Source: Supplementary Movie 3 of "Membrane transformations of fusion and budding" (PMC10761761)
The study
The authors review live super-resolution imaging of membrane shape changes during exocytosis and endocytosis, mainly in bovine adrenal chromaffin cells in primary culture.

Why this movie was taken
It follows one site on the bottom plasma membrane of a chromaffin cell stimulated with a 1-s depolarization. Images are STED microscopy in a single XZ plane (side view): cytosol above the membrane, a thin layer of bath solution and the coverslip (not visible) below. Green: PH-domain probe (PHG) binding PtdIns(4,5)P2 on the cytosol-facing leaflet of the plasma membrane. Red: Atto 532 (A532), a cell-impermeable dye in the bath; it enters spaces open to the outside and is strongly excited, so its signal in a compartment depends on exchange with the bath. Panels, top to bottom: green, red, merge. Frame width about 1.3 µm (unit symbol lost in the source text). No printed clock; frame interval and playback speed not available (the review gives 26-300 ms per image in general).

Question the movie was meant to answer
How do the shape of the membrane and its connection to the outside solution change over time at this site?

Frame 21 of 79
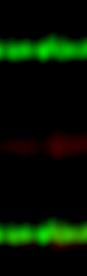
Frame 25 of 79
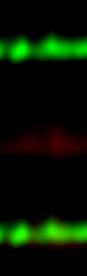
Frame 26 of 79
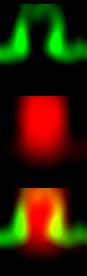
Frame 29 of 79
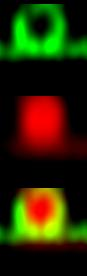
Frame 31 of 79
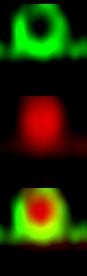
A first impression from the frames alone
Two PtdIns(4,5)P2-rich spots flank a depleted gap and predict the two walls of the pocket before it appears. Seen: by frame 25 PHG is concentrated in a clump and a bump about 450 nm apart, PHG between them is dim, and A532 appears beneath that gap. One frame later the two limbs of the pocket stand at nearly the same two places. Inference: in side view this could be a section through a PtdIns(4,5)P2-rich ring with a depleted centre that marks the fusion site. It could also be membrane already lifting as an unresolved first pore opens, so that frame 25 is the start of fusion rather than preparation for it. PtdIns(4,5)P2 clusters at docking sites are known in neuroendocrine cells, but the match in spacing to a wide mouth is not explained by the background.

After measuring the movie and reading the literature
Membrane gap probably marks fusion's start, not preparation
In one event, two bright membrane spots flank a dim gap one frame before a large vesicle is seen open, but outside dye rises across the same stretch in that very frame, so the pattern more likely shows the opening beginning than a lipid ring prepared in advance.

The tests that would decide this cannot be run here: a general membrane dye, XY or volume imaging for a ring, and many wide-mouth events aligned to dye entry. Everything below rests on one event; the test that could be run, repetition, came out against the reader's precursor (0 of 5 movies).

The pattern in frame 25 is real. PHG peaks lie about 490 nm apart with a 50% dip between them. The walls of frame 26 match on the left within a pixel and on the right within about 60 nm. The wall-minus-centre index is in the top 0.6% of windows from frames 1-25. The claimed build-up is not established: frames 23 and 24 score 0.15 and 0.25, below the null's 95th percentile of 0.41, and shallower pairs with similar spacing appear in earlier frames. The right spot lies on an older raised dome with dye beneath it.

In frame 25 the bath dye also changes. In the gap it jumps 2.78-fold, against at most 1.30-fold before; the largest local rise is 566 against at most 118 earlier. Its centroid climbs from about 4 px below the PHG ridge to nearly level with it, while the ridge stays put and loses 21-31% of its signal. The rise spans x=25-58, close to the later mouth at 21-57.

Some of this counts against a simple pore. The dye rise peaks at x=49, on the right bump rather than at the PHG minimum; the dye reaches membrane level but not clearly above it; and it is about 6% of the next frame's. A brief shallow indentation therefore stays open, although the PHG ridge in the gap does not rise.

What is seen is simultaneous PHG loss and dye entry over a mouth-wide stretch. That the loss is a hole, opened within that frame's scan, is inference: scan order, frame interval and continuity are unknown. I give the onset of opening about 70%, indentation 12%, ordinary heterogeneity 11%, a prepared lipid ring 4% and blending 3%.

None of the five other movies shows a wide base mouth, and two start as hemi-fusion with few earlier frames, so a precursor peculiar to wide mouths is untested rather than excluded.

The source paper, the nearest work opened, treats dye entry as pore opening and reports rapid expansion. Its Fig. 2d goes from flat membrane to open pocket. Elsewhere the same lipid sensor rises at fusion, not as a pair before it. What remains new is one transition frame, of low interest.

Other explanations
1. Shallow indentation or membrane relief letting bath dye rise just before fusion (about 12%; raised from 7%). For: dye rises under the right bump too, peaks there and stays at membrane level. Against: the PHG ridge in the gap does not rise (centroid 49.7 to 49.5) and PHG falls there.
2. Ordinary drifting PHG heterogeneity plus an older dome on the right (about 11% as sole cause; probably explains frames 23-24). For: earlier pairs with similar spacing. Against: frame 25's depth and the dye jump.
3. PtdIns(4,5)P2-rich ring with depleted centre that prepares fusion (about 4%). For: weak index rise in frames 22-24 before any dye rise (0.08, 0.15, 0.25). Against: this is inside the null, 0 of 5 movies repeat it, and one XZ plane cannot show a ring.
4. Display blending of frame 26 into 25 (about 3%). Against: different weights in green (0.096) and red (0.032) and little temporal smoothing; red saturation makes this comparison imperfect.

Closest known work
Nearest opened: PMC10761761 (figures): same preparation and apparently the same event; dye entry defines pore opening and rapid expansion is reported; differs only in not showing the transition frame. What is left as new is that single frame's PHG gap with membrane-level dye.
PMC7442956 (opened): PH-PLCδ1 accumulates transiently at Weibel-Palade body fusion sites beside a darker pore region; endothelial cells, at or after fusion, not before.
PMC7444259 (opened): PIP2 sensor transiently rises at fusion in MCF-7 cells; no lipid sensor highly enriched at docked vesicles; no paired spots.
PMC9444071 (opened): review of these STED methods with PH used as a membrane label; no pre-fusion pair in the passages read.
PMC10916877 (not opened; search result): phosphatidic acid at docking and fusion sites in PC12 cells.

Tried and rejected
Rejected: blending or smoothing as the full cause; gradual build-up beyond chance in frames 23-24; repeat in other movies (0 of 5). Withdrawn from my first draft: that dye stands clearly above the membrane and exactly where PHG is lost; the aligned panels do not show this. Movie 6's site brightens at its centre with a faint rim in frames 58-60, the opposite of a depleted centre. Movie 1 frame 2 shows a clump and gap just before its Ω-profile, but the index at its walls is ordinary. Larger-than-usual jumps at 27-28, 35-36 and 59-60 mean dropped frames cannot be ruled out; continuity of 25 to 26 cannot be checked.

